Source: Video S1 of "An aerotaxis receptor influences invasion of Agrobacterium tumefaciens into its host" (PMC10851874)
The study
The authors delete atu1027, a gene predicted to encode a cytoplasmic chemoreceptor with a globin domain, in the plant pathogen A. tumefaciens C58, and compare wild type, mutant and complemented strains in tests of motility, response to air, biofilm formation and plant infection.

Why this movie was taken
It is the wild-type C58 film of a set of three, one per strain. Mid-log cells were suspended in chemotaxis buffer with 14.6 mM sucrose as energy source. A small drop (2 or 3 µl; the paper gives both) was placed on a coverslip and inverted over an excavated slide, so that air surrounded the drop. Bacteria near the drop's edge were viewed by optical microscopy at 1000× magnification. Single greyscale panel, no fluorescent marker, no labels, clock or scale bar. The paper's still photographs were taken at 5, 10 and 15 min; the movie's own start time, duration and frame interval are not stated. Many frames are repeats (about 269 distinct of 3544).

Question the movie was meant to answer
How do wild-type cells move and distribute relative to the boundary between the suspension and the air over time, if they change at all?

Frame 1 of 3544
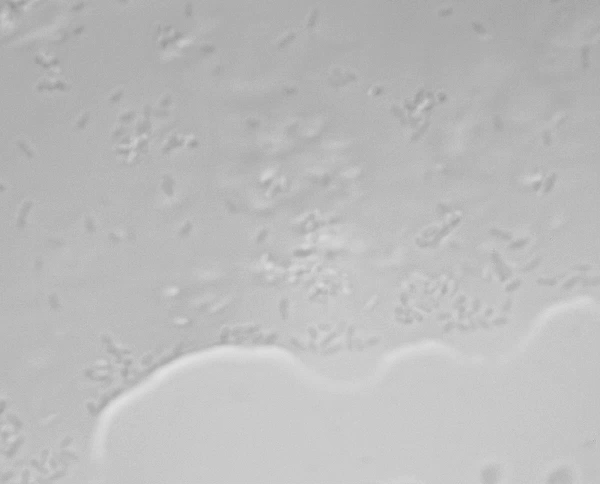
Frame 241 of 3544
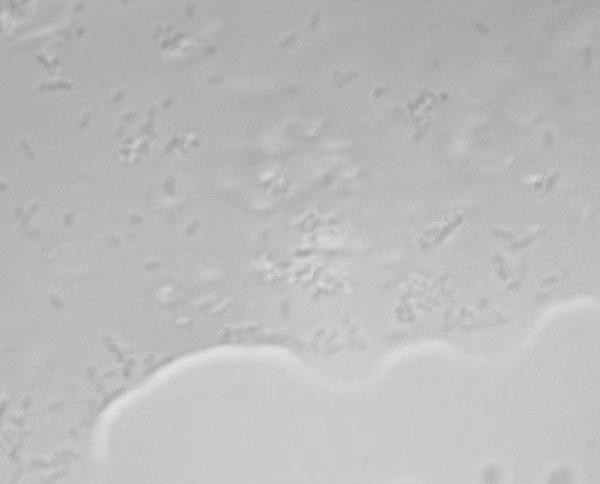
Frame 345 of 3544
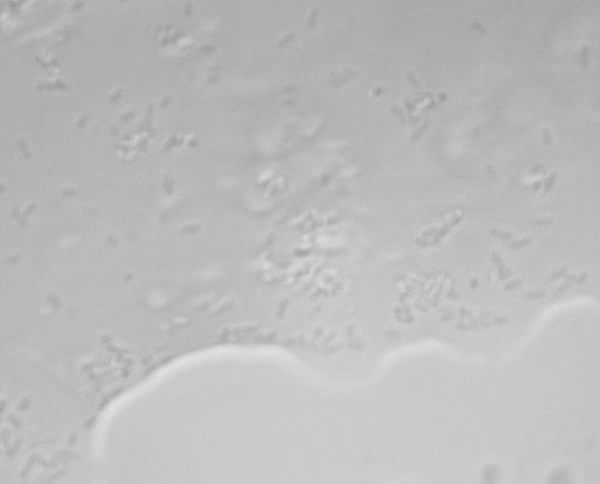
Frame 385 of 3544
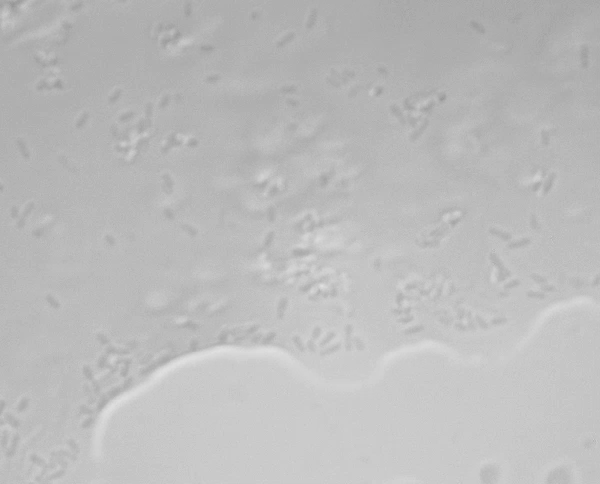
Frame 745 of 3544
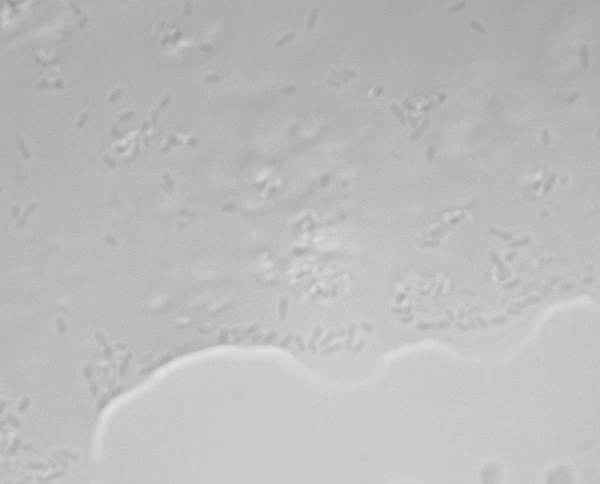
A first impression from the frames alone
Cells stay out of the liquid lobes and line up along a smoother contour than the meniscus. Seen: at the crown and left shoulder, where air bulges into the liquid, rods lie almost against the visible edge. In both dips the fan and the right-hand row stay well back, leaving a pocket about one to several cell lengths deep that is essentially empty in every sampled view, although cells cross or stop just behind it repeatedly. The boundary of occupied liquid therefore cuts across the scallops. Inference: clearance depends on local edge shape. A diffusing oxygen field would do this, because a lobe bordered by air on two sides is the best-aerated liquid and cells preferring lower oxygen would avoid it. A film too thin for a swimming rod would also do it. Earlier notes mention only that the right-hand row sits slightly back from the edge.

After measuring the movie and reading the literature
Swimming bacteria stop short of scalloped drop rim
At the edge of a tiny drop, swimming bacteria were never seen inside the lobes of the scalloped rim; they stop at a sharp, fixed and smoother line, most likely because the liquid beyond it is too thin or absent, although its thickness was not measured.

The cause was not tested: neither film thickness nor oxygen can be read from these films, and there are no beads or nitrogen controls. What can be tested is where the bacteria go, and there the first reader was right.

In the wild-type film a moving cell was seen inside the two lobes in 0 of 275 distinct pictures. In the 15 px just behind, one was seen in 96 pictures at the first dip and 169 at the second. Real cells pasted into the lobes were recovered in 192 of 200 trials, and no stuck cells lie there. The gap is about 35 px in the dips but 4-5 px at the left shoulder, and the limit is smoother than the rim. One caution: much of the limit in the dips is lined by stuck cells, so only 17 of 75 columns in the first dip and 29 of 70 in the second were traced from moving cells.

The limit behaves like a wall. Occupancy peaks at or a few pixels inside it and falls to 1% of the peak or less within 8 px beyond, in every zone measured. It stays in place through the film, and moving cells beside it lie along it. The complemented strain has the same sharp limit inside a scalloped line, with 0 of 277 pictures showing a cell beyond; a looser detector flagged one picture in one zone. Its cells stay back everywhere, so it does not repeat the near-contact at a crown. The mutant film cannot test the point.

A wedge thinner than a cell, or an outer line left by earlier wetting, explains this best. The two cannot be told apart, so even the word liquid for the lobes is unproven. Oxygen avoidance fits worse because the limit is a step and cells nearly touch the rim at the shoulder. But the models weigh less than I first thought: the 3.5-fold spread in oxygen deficit rests on the shoulder alone, and elsewhere the limit is within about 1.4-fold in this film and 1.4-2.1-fold in the other.

The passages of the paper that I read report accumulation at the boundary. Fig. 5 shows the empty strip without comment. Thin films are known to stop swimming bacteria (PMC4725831), so only the setting is new. The practical point is that distance to the bright line may not be distance to air.

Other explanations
(1) Oxygen avoidance, about 0.06. Against: the step-like limit, and the left shoulder, where cells come within 4-5 px of the rim. In models with four uptake settings, the oxygen deficit at the S1 limit differs 3.4-3.5-fold between zones. For: that spread rests on the shoulder alone. Without it the S1 zones differ only about 1.3-1.4-fold, and S3 zones 1.4-2.1-fold, so the models alone do not exclude an oxygen contour there. My first model gave a fourfold spread but was inflated at the right by its boundary. All assume two dimensions and liquid-filled lobes. (2) Residue line outside the true drop edge, so no liquid is avoided: about 0.35, counted within the best explanation and not separable from thin film. (3) Surface skin or a layer of stuck cells as barrier, about 0.07. Against, weakly: the limit is equally sharp at the bump and right, where no stuck cells line it (by eye). Not tested directly. (4) Detection or focus artefact, about 0.02. Against: pasted cells recovered in 96% and 91% of trials.

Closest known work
Nearest: PMC4725831 (opened, passages only): Pseudomonas protegens on wet ceramic; thin film and capillary pinning slow and stop flagellar swimming. Same: film thickness limits swimming. Differs: rough porous surface with film measured. Left as new here: only the setting, a drop's scalloped rim with a cell limit inside it, without a film measurement. PMC12541401 (opened, passages only): E. coli in flat drops, motile shell about 300 um wide following the drop boundary through oxygen supply. Same: drop edge, oxygen, motility. Differs: scale, and no avoidance of the rim. PMC9476585 (not opened, abstract): liquid films and bacterial dispersal on printed devices. PMC10851874 (source, opened at passages). Contact-line and coffee-ring searches gave no bacterial match in titles and abstracts.

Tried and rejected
Cell-free average to show an optical edge at the limit: too few usable pixels and mixed with rim fringe, so open. First oxygen model: right-hand value inflated by its boundary, replaced by four settings in a check. Drift: limit and rim do not move. Detector blindness: pasted cells recovered, looser detector unchanged in S1. Static cells in lobes: none. S2 as non-swimming control: too sparse. Microns and seconds not used, since the movie has no clock or scale.

